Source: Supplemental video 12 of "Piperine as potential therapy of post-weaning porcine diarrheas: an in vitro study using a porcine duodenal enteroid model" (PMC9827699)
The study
The authors grow enteroids ("mini-guts") from duodenal crypts of weaned piglets and use them to test piperine, a compound from black pepper, on processes linked to post-weaning diarrhea: oxidative stress, inflammation, barrier leakage and fluid secretion.

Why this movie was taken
It is one arm of a swelling assay, in which the area of each enteroid is used as a readout of fluid secretion. 3D enteroids in Matrigel in a 48-well plate were treated for 1 h with DIDS (200 µM), a non-specific chloride channel blocker, before heat-stable E. coli enterotoxin (STa, 100 nM) was added. Other arms had vehicle, STa alone, or STa with piperine or a CFTR inhibitor. The images are greyscale and appear to be transmitted light; no fluorescent marker is described. Single panel, one image every 5 min; the printed clock runs from 0:00:00 to 3:00:00, with zero presumably near STa addition (not stated exactly). Scale bar 1000 µm.

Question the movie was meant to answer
With DIDS and STa both present, does the size of the enteroids change over 3 h, and if so, how?

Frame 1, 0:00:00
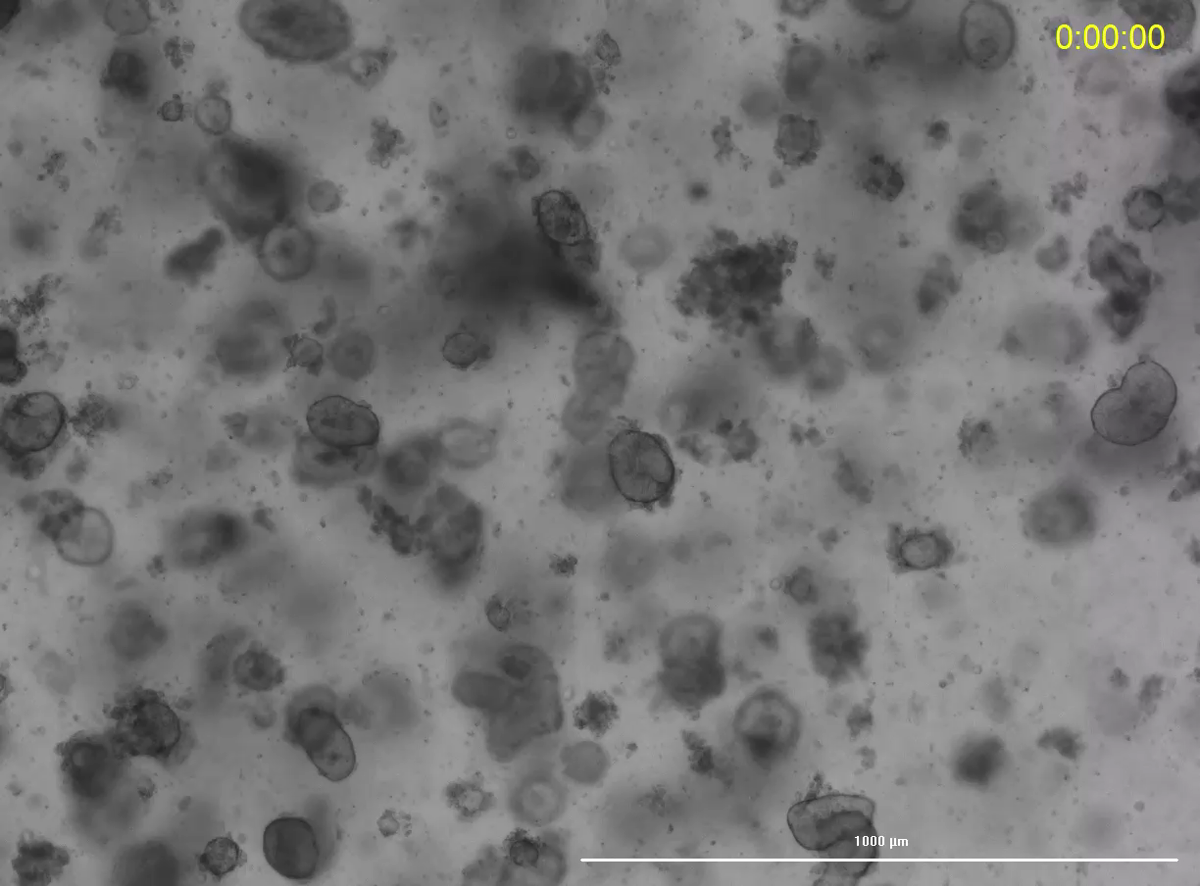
Each enteroid is a closed sac of duodenal epithelium in Matrigel. A single cell layer grown from crypt stem cells seals its lumen with tight junctions, normally with the apical side facing inward. From other work, STa binds guanylate cyclase C on the apical membrane, and the resulting cGMP activates kinase that opens CFTR. Chloride loaded basolaterally by NKCC1 then leaves into the lumen, sodium and water follow, and the trapped fluid opens the lumen and stretches the wall. STa added to the medium must first reach those inward-facing receptors; in other porcine enteroids its small size is thought to let it slip through tight junctions (PMC8235647), so a response after some delay is plausible.

DIDS tests how much of this secretion needs DIDS-sensitive anion transport. It inhibits calcium-activated and some other chloride channels and anion exchangers, but blocks CFTR poorly from outside, so swelling could persist.

At clock zero, after the DIDS hour, most sharply outlined enteroids, about 60–180 µm long, have a crisp basal border but a fairly even interior without a distinct lumen, so their lumens are probably narrow or collapsed. Only a few show a pale centre. Filling should therefore appear first as a lumen opening inside a thick epithelium, before much outward growth. Several enteroids are indented or folded, which also leaves slack. Dark material inside some is probably shed cells or mucus, while the ragged clusters between them are probably dying cells or compact fragments. One frame cannot show whether secretion has begun.

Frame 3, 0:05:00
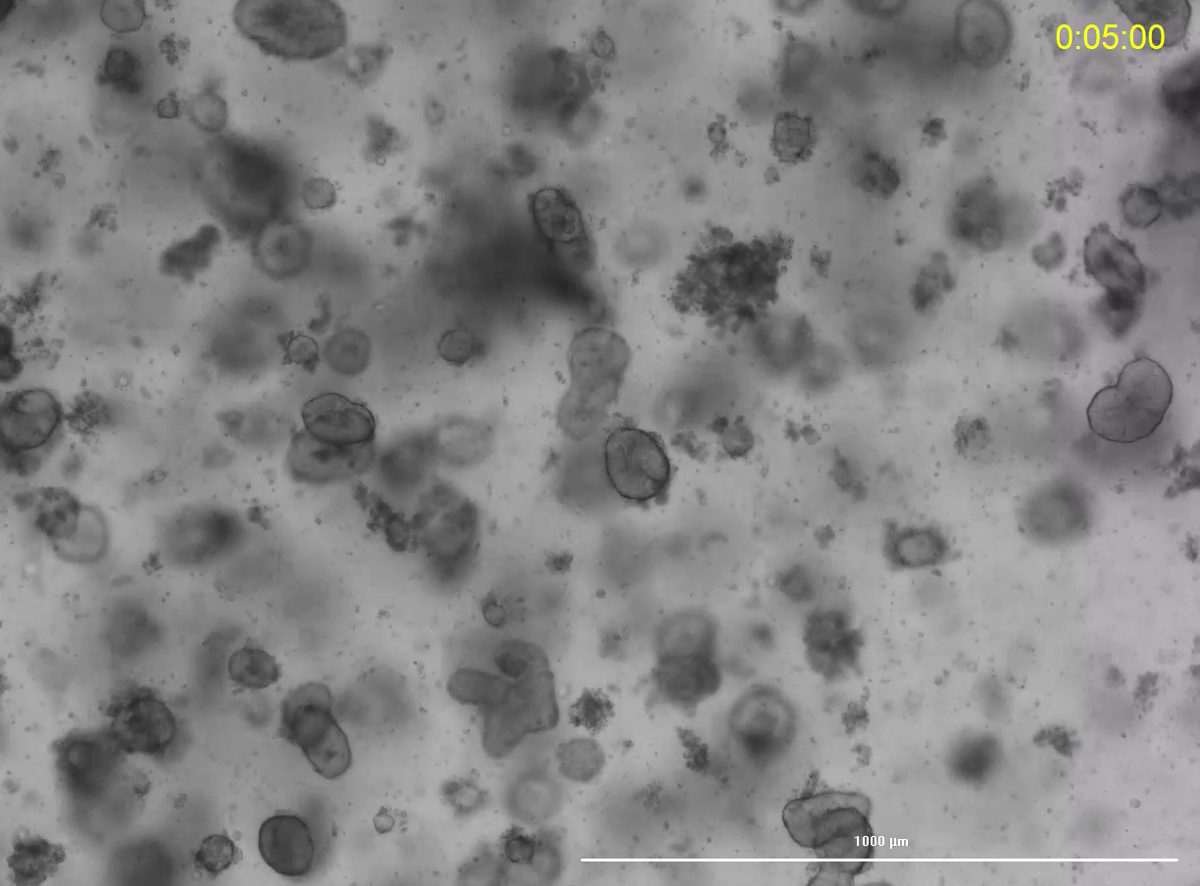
The enteroids have not visibly swollen in these first five minutes, so little net fluid has entered their lumens. The sharply outlined oval sac near the middle of the field is still about 110 by 125 µm, and the kidney-shaped one keeps both its length and its indentation. That indentation is informative: incoming fluid should push out a slack fold before it stretches the wall, and the fold is still there. Walls and internal folds look crisper in several sacs, but the whole field has shifted and refocused slightly, so this is not evidence of wall thinning.

A quiet start fits the time STa probably needs to cross Matrigel and reach apical guanylate cyclase C, and for cGMP to build up and open CFTR. It would equally fit DIDS holding back secretion. Five minutes cannot separate the two, and a diameter change of a few micrometres would be missed here.

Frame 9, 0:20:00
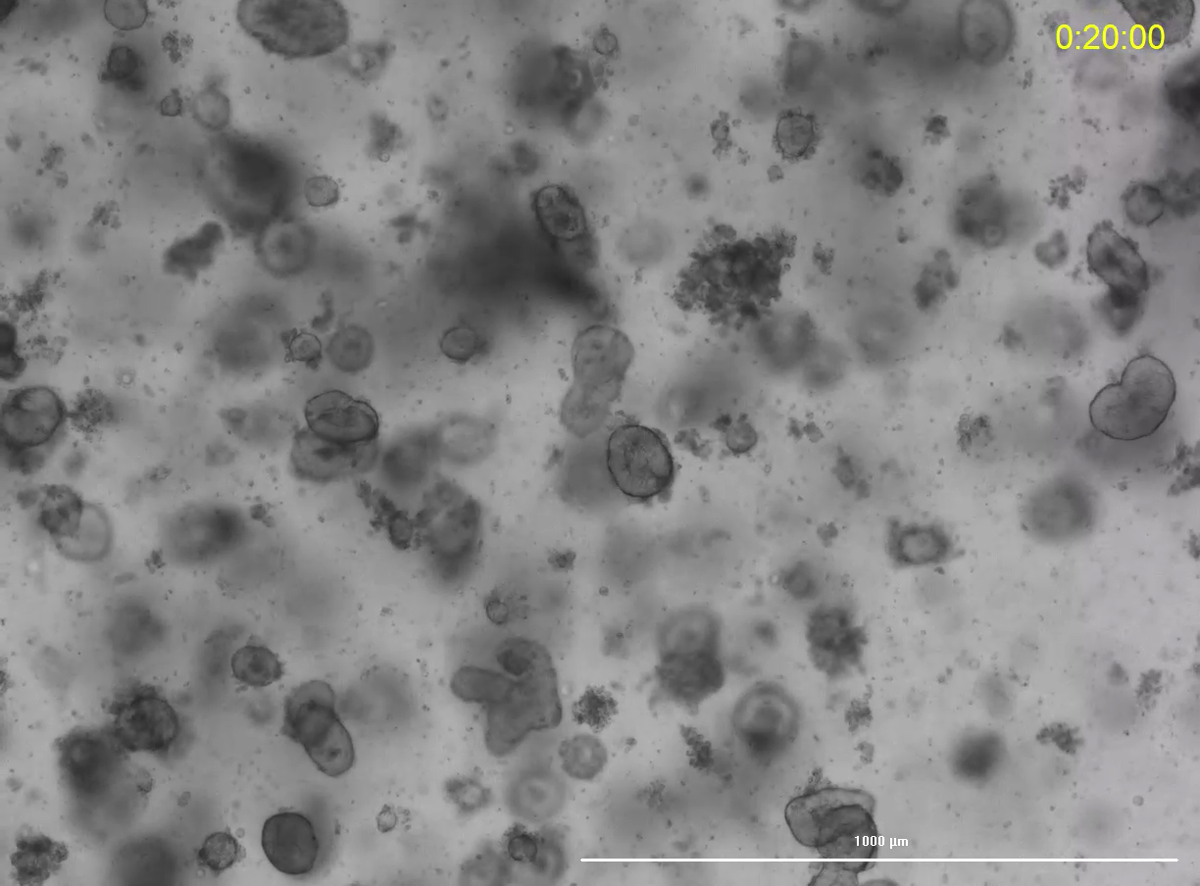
The enteroids have not swollen measurably at 20 minutes, but the first lumen may be starting to open. The small round enteroid beside the lobed one was an even disc at the start, and a paler patch now sits at its centre while its outer diameter stays at about 78 µm. A little fluid parting the apical surfaces of a collapsed lumen would look like this, though the image has also grown crisper overall, so this is only a candidate.

The larger enteroids show nothing comparable. The kidney-shaped one keeps its size and indentation, and the lobed one still looks evenly filled. The central oval has a less distinct crease and more internal texture, but its outline has not grown.

A slow start would fit the time STa needs to pass the epithelium and reach apical guanylate cyclase C, with cGMP then building up. It would also fit DIDS restraining anion exit. No enteroid collapses, so DIDS plus STa is not causing obvious acute damage.

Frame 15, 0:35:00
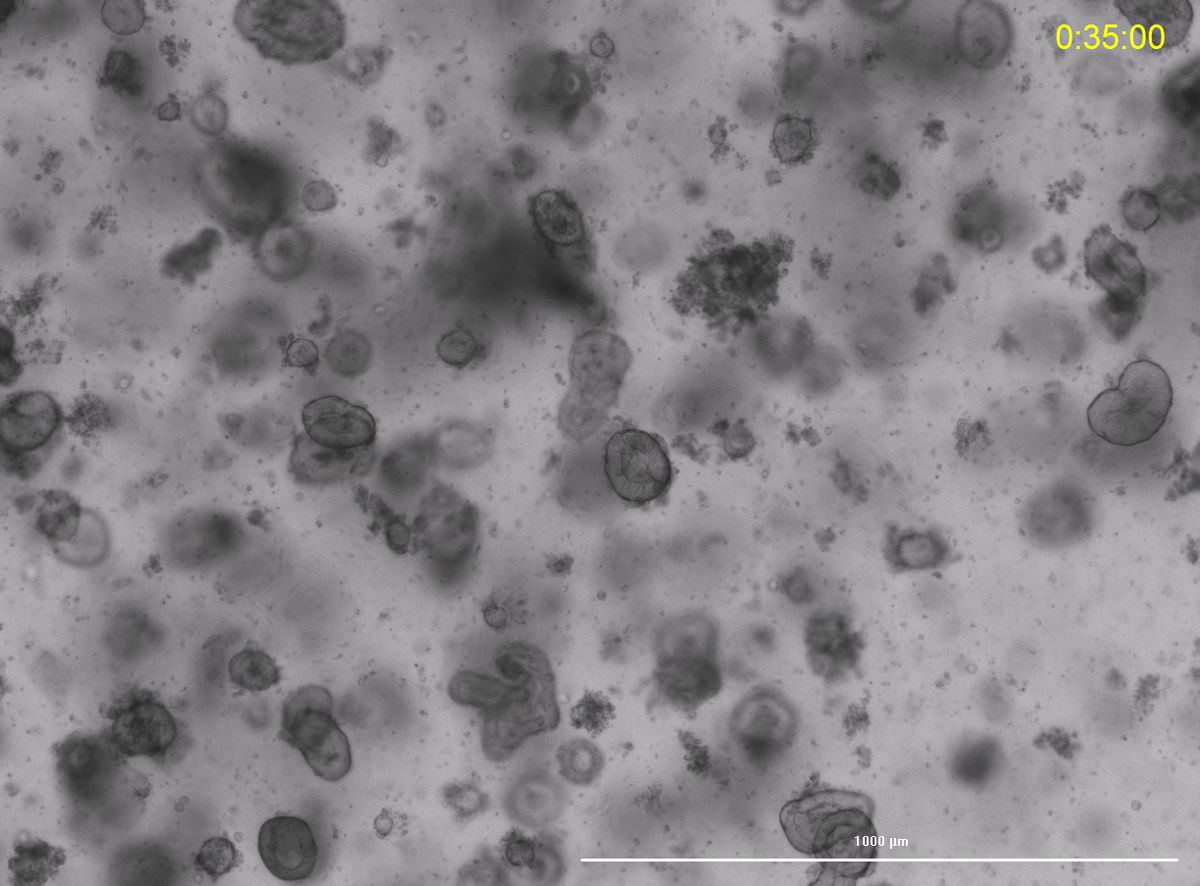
Some enteroids are now secreting into their lumens, so the quiet phase has ended for part of the population. The small round enteroid beside the lobed one has turned from a disc into a ring, with a clear lumen about 30 µm wide inside a wall about 24 µm thick. The dense oval next to the overlapping pair shows a pale lumen about 45–50 µm across, and its outer area has grown by roughly 13%. The lobed enteroid shows an inner contour parallel to its outer edge, probably the apical border of its epithelium drawing apart.

The image has become sharper over this interval and could make such contours easier to see, but it would not enlarge the dense oval. Enteroids followed in the same study's vehicle movie sharpen similarly without opening lumens like these.

The response is uneven. The kidney-shaped and central enteroids have grown only a few percent, and the kidney-shaped one keeps its notch. With DIDS present, anion and fluid secretion has been slowed at most in the responders, not abolished. CFTR is a likely exit path because DIDS blocks it poorly from outside, but nothing here reports the channel.

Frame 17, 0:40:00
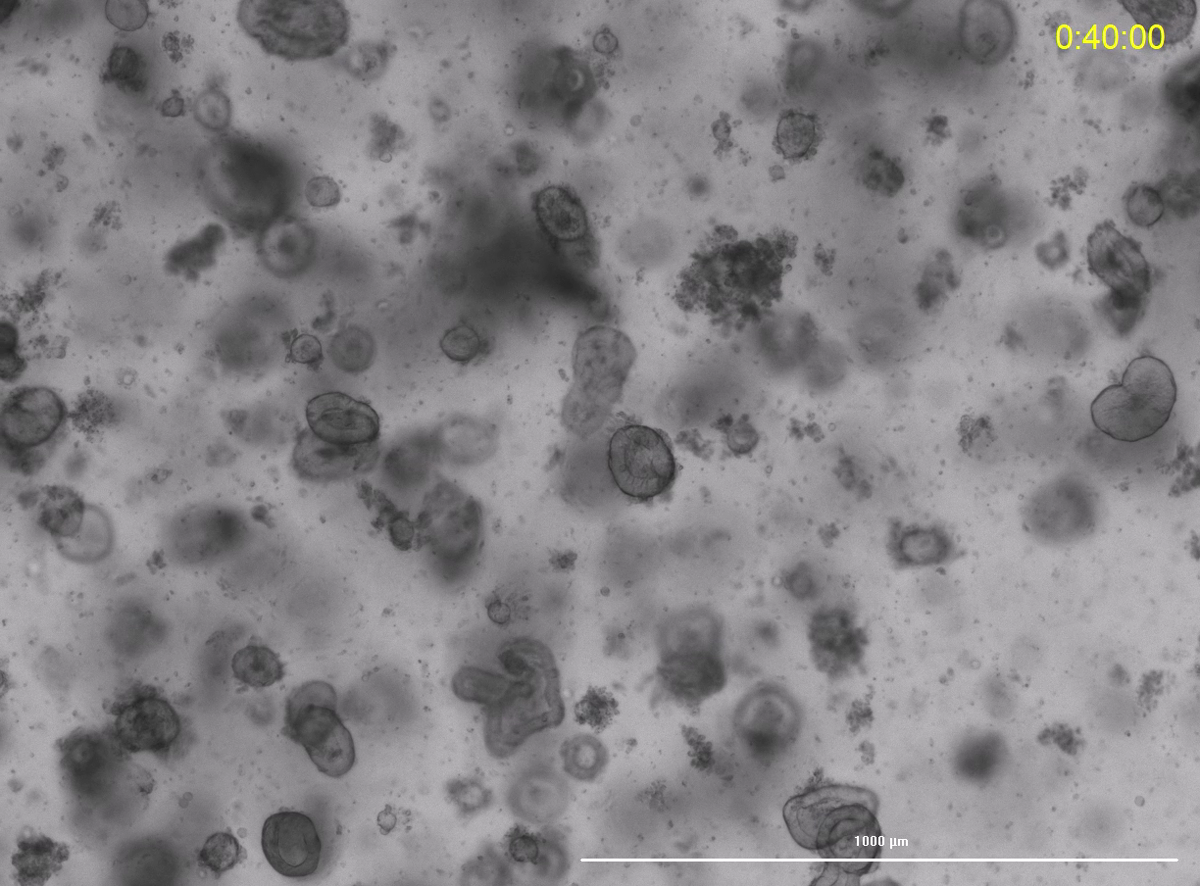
The responding enteroids keep filling over these five minutes. The dense oval next to the overlapping pair reaches an outer area about 16% above its start, and its pale lumen continues to widen. The small round enteroid's lumen is slightly wider, at about 32 µm, with little outward growth. Fluid seems to open a collapsed lumen first, so the outer area that this assay measures lags behind the start of secretion.

The central oval remains about 110 by 120 µm. Along its lower side, short radial lines run between the outer edge and an inner contour. These are probably lateral borders of columnar cells with their apical surface facing the lumen, in a band about 25–30 µm deep. Stretch from a filling lumen should flatten these cells, and they have not flattened, so this enteroid has taken up little fluid.

The split between neighbours in the same gel argues against toxin diffusion through Matrigel as the only limit. Differences in tight-junction leak, receptor or transporter number, or sensitivity to DIDS could separate responders from non-responders.

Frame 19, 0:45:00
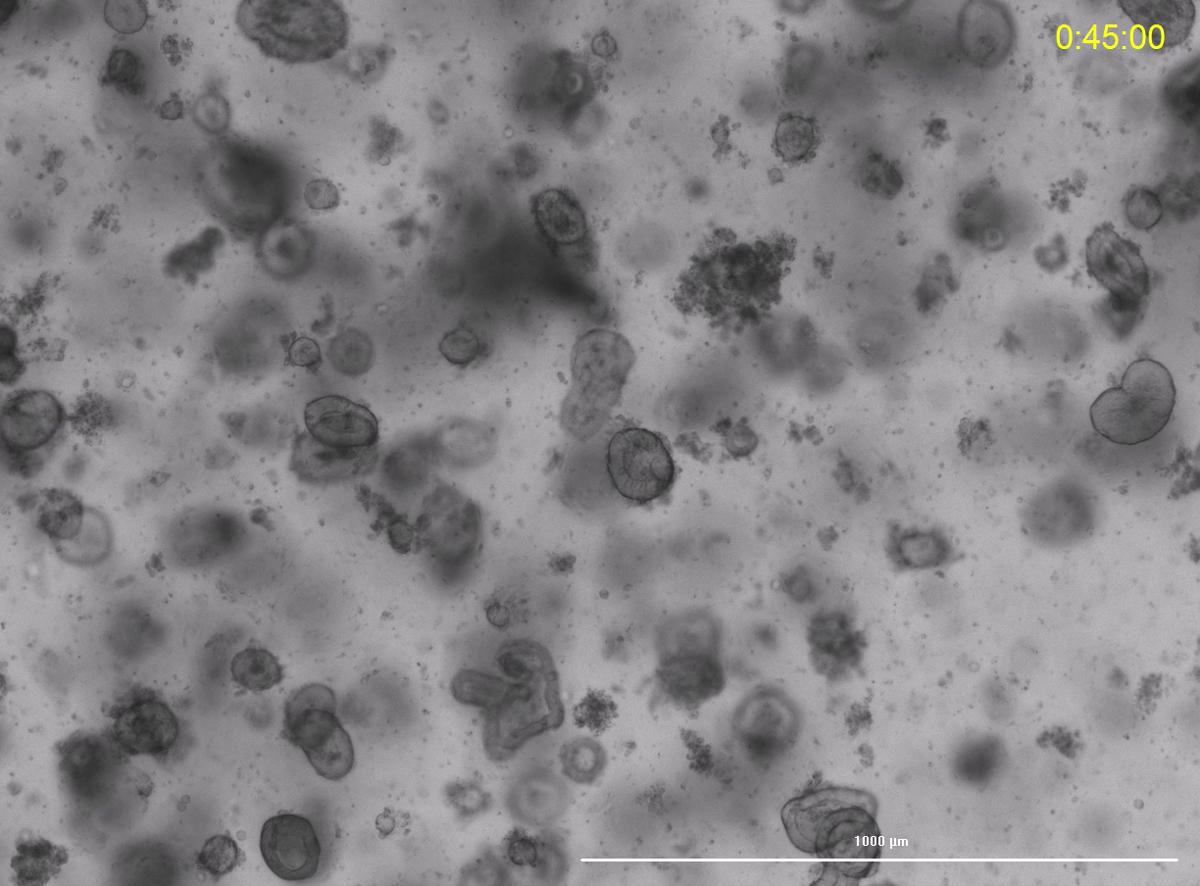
Fluid continues to enter several enteroids, and lumens are now appearing in new ones. The dense oval next to the overlapping pair has gained about 18% in outer area. The small round enteroid's lumen is about 33 µm wide. In the lobed enteroid the inner contours have moved apart to leave a paler space in its body, as expected when its apical surfaces separate. The folded enteroid near the kidney-shaped one now shows inner contours around a narrow central slit.

The overlapping pair, the creased oval and the kidney-shaped enteroid still change little, and the kidney-shaped one keeps its notch. Onset is therefore staggered between enteroids, as might follow if STa crosses some tight junctions faster than others, or if secretory capacity differs.

The outer edge of the lobed enteroid has hardly advanced although a space has opened inside it. A folded, collapsed sac can take in fluid by unfolding its lining, so area alone understates its secretion. The walls stay continuous, with no sac collapsing.

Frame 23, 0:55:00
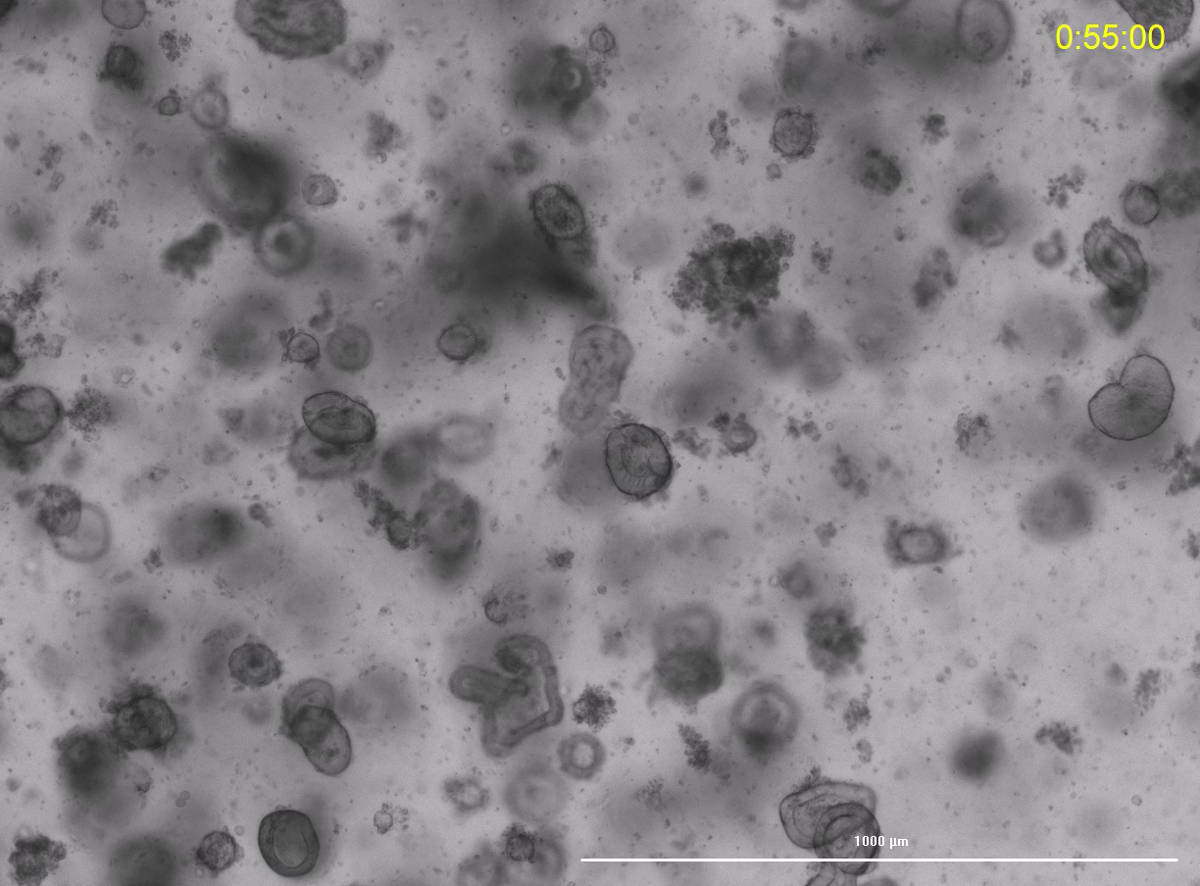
More enteroids are secreting into their lumens as the clock nears an hour. The dense oval has gained about 21% in outer area around a lumen of roughly 63 µm, while its wall has thinned to about 23 µm. The small thick-walled enteroid beside the overlapping pair has grown about 10%. Another small round enteroid, solid ten minutes earlier, now has a bright crescent beside its luminal clump, so fluid is separating shed material or mucus from the apical border. The folded enteroid's slit has also opened.

The central oval stays near 115 by 125 µm, and its epithelium keeps its height. The kidney-shaped one is only about 4% larger and keeps its notch, so these two remain weak responders.

In other work, forskolin often swells intestinal organoids visibly within an hour by entering cells directly. STa must first reach apical guanylate cyclase C, and lumens opening here after 20–50 minutes fit that slower route. DIDS may also be reducing the rate, but it has not stopped secretion.

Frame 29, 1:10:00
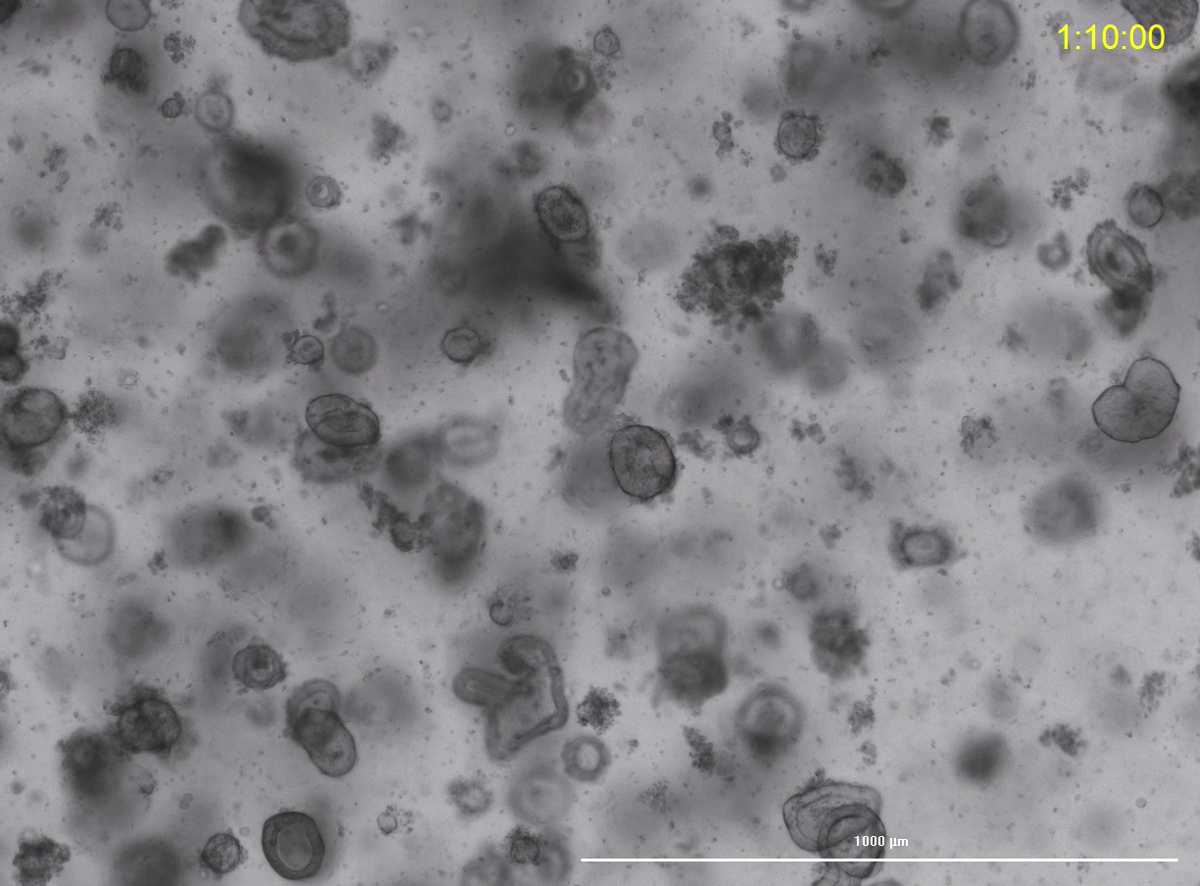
The responding enteroids keep taking up fluid through 1:10, though the dense oval is starting to slow. Its outer area is about 26% above the start, with a lumen near 68 µm. The small thick-walled enteroid has gained about 16%, and a clear crescent is opening around its clump. The folded enteroid now has a recognisable lumen, and the lobed one a wide pale space, while its side arm stays narrow.

The central oval remains about 115 by 125 µm. Its radial lines are less distinct without its outer edge expanding, so a slight change of focus or tilt is likelier than cells flattening.

DIDS may have its own access limit. It is a charged disulfonate that crosses membranes poorly, so in these probably apical-in sacs it should mainly meet basolateral transporters, such as DIDS-sensitive bicarbonate cotransporters and anion exchangers, rather than luminal channels. NKCC1 could still load chloride and CFTR could still release it, which would explain why secretion continues with DIDS present. The movie does not identify the route.

